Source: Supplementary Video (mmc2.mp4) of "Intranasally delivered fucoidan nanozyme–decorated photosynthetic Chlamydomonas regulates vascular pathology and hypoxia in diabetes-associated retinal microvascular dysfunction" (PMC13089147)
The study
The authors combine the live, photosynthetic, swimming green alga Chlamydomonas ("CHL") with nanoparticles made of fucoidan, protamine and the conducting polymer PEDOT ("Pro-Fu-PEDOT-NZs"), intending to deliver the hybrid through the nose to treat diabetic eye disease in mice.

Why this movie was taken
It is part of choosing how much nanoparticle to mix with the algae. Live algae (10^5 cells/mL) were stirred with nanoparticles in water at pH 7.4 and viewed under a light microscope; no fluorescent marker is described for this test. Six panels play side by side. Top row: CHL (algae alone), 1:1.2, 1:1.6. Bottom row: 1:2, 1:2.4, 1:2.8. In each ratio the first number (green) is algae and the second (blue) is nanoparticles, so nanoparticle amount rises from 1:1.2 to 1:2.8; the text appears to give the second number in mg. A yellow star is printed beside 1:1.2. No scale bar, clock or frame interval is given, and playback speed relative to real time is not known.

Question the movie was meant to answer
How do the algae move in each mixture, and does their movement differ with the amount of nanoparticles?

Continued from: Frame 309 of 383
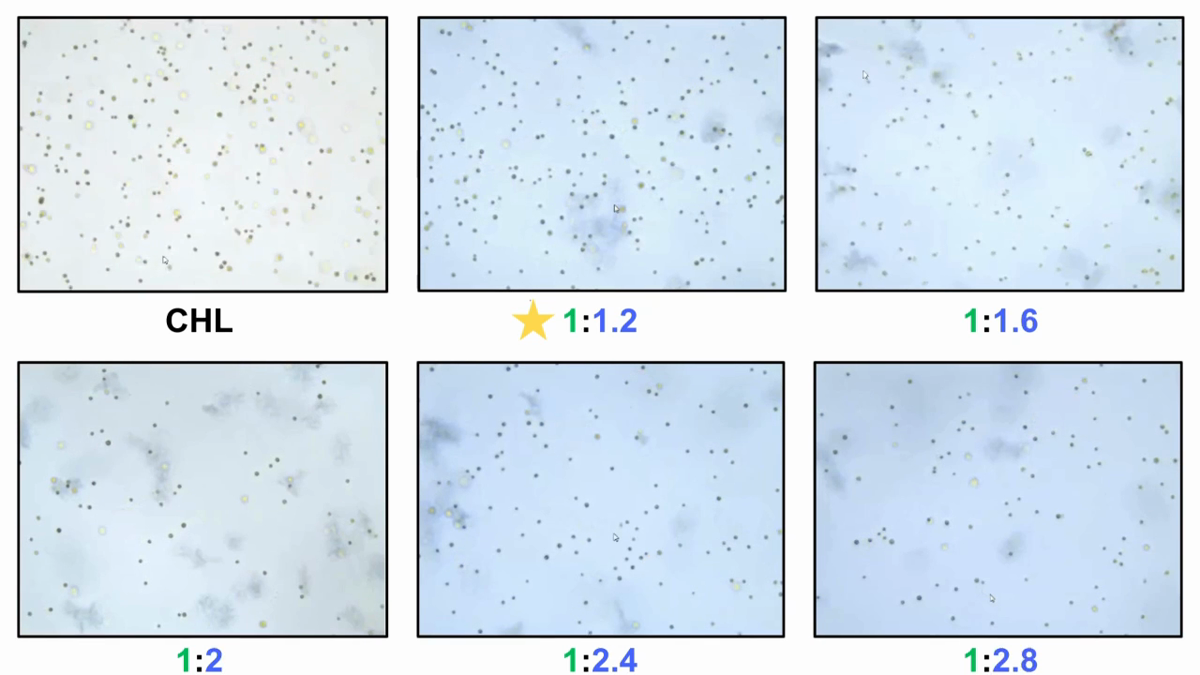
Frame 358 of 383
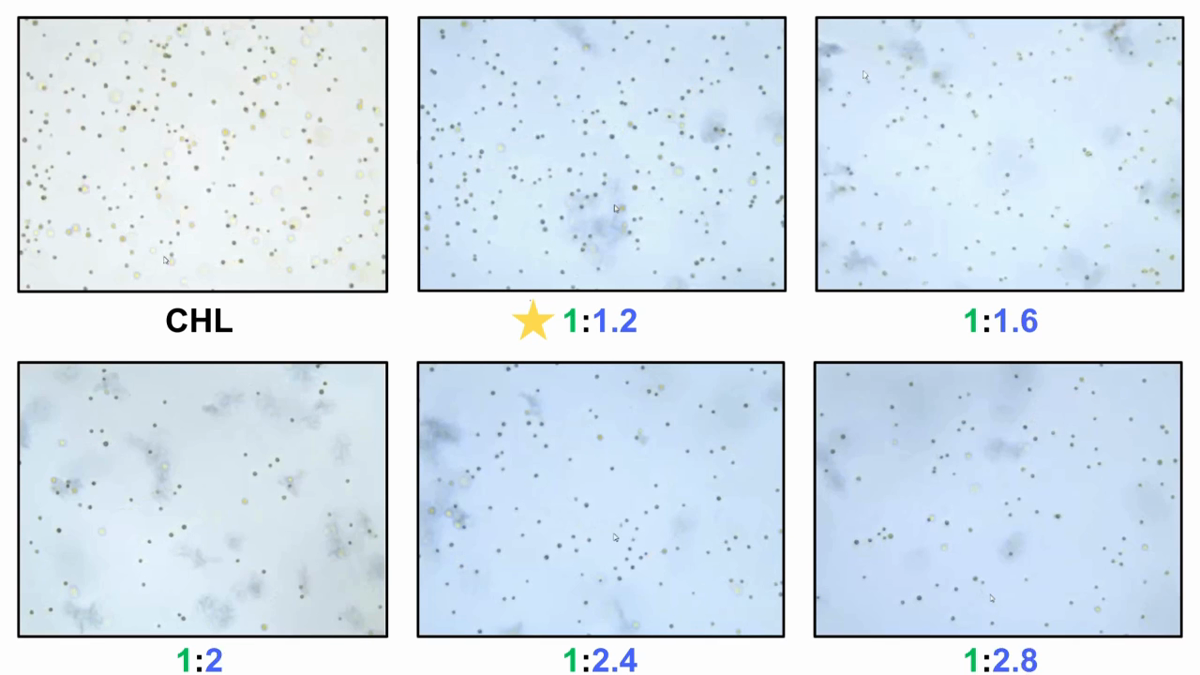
The algae alone keep swimming independently early in this interval, then every cell stops at once. The short row below the middle of the field breaks up, as does the knot beneath it, which weakens my suggestion that those cells were adhering or resting. More large, pale cells appear as cells spread through depth. From frame 326 the whole pattern is fixed, including cells far out of focus. Flagella would not fail in all cells simultaneously, so this is a held image and says nothing about motility.

The mixtures stop even sooner, each after one last picture at frame 310 or 311. In that step at 1:2 a few free cells shift by about a body length while cells on aggregates stay put. At 1:2.8 the large mid-field cell moves a little and fades, probably continuing out of focus, and most sharp cells at 1:1.2, 1:1.6 and 1:2.4 hold position. After that every mixture is a held image too, including the swimmers at 1:2, so the later stillness cannot be added to the evidence for immobilisation.

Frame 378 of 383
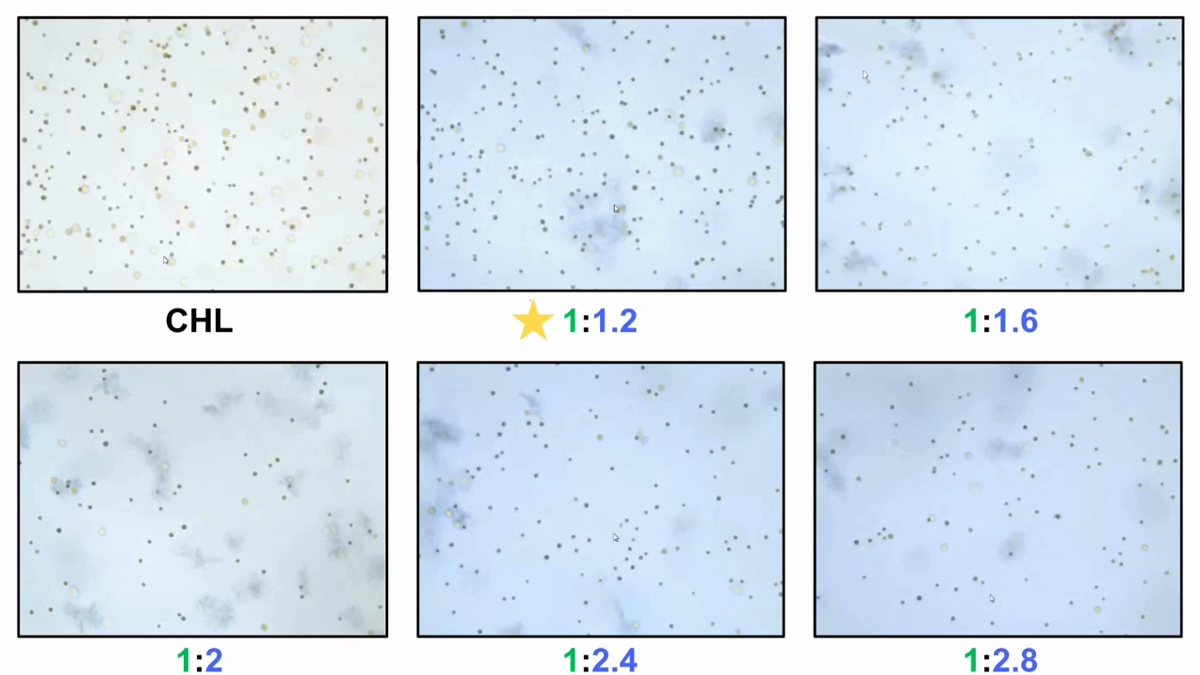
No alga visibly moves in this interval, whether alone or in any mixture. Even the untreated population and the free cells at 1:2, both active earlier, keep every position and focus state. Independent swimmers would not all stop together, so all six recordings have ended on held images, and this stillness says nothing about flagella, adhesion or toxicity.

The case therefore rests on earlier footage. In the algae alone roughly four in five cells were moving at any time. At 1:2 about one in five were, along directed paths, while most cells on aggregates stayed put and a few left or returned. In the other mixtures, including 1:1.6, only about one cell in ten swam, but those cells also followed continuous paths. The nanoparticles thus seem compatible with swimming in some cells, while most are stationary. Motility did not fall steadily with dose, and the starred 1:1.2 did not visibly swim best by share, so that choice probably rests on other measurements, such as loading or viability. With real-time rates unknown and flagella unresolved, adhesion cannot be separated from flagellar arrest.

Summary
Chlamydomonas swims by beating two flagella, and cationic protamine probably helps the nanoparticles stick to its negatively charged wall. The algae alone swam independently across the field and between depths until frame 326: about four in five tracked cells were moving at any time, neighbours headed in unrelated directions, and there was almost no shared drift. Their groups formed and dispersed, although a few cells barely moved. The jumps before frame 20 came from pictures shown out of sequence; there was no later cut.

Every mixture held smoky patches, probably nanoparticle aggregates, that stayed in place. At 1:2 about one cell in five was moving, along directed paths (clearest in frames 153–229), while most cells on aggregates stayed put. At 1:1.2, 1:1.6, 1:2.4 and 1:2.8 most sharp cells kept their places, but roughly one in ten swam, some for six to nine body lengths. All panels were refreshed about every three frames, so the stillness up to frame 310 is real. Mixtures froze at frames 310–311 and the control at 326, as held images.

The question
The movie answers this partly. Adding nanoparticles went with a large drop in the share of swimming cells, from about 80% in the control to about 20% at 1:2 and 8–10% in the other mixtures. The drop did not deepen steadily with dose, 1:1.6 was only slightly the least active, and starred 1:1.2 was not the most motile by share. Cells that did swim advanced 12–25% less between pictures than control cells, which would mean modest slowing if all recordings ran at the same pace. In other work, a cationic chitosan-nanoparticle coat about halved Chlamydomonas speed without stopping it (PMC7435244). One field per ratio and unknown real-time rates prevent true speeds or a firm dose ranking.

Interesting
1. Each mixture is split into still and swimming cells, and many still ones lie away from visible aggregates, especially at 1:1.2 and 1:2.4. Cells may stick to glass through particles or flagella, or their flagella may be shed or arrested. The stillness is fairly certain; its cause is not. Flagellar adhesion is stronger in blue than in red light (PMC7759384), so red illumination should free cells held that way; high-speed phase contrast and a viability stain would test flagellar arrest.

2. Most cells on aggregates at 1:2 stay while free neighbours swim, but contact is not always final: one cell left the left-hand aggregate (frames 185–221), and another paused over an upper aggregate, moved off, returned and then left (frames 230–310). This could be electrostatic capture of variable strength. I am moderately confident of local retention, less of the mechanism. Salt or heparin should release cells if charge holds them, and labelled nanoparticles would show contact.

3. The 1:1.6 to 1:2.8 fields show fewer cells than the control or 1:1.2, and all mixtures show fewer defocused cells than the control (frames 1, 146, 378). Flocculation or settling could remove cells from suspension. Confidence is low, because sampling and optics could explain it. Counting replicate fields through depth over time, with a nanoparticle-free settling control, would test it.

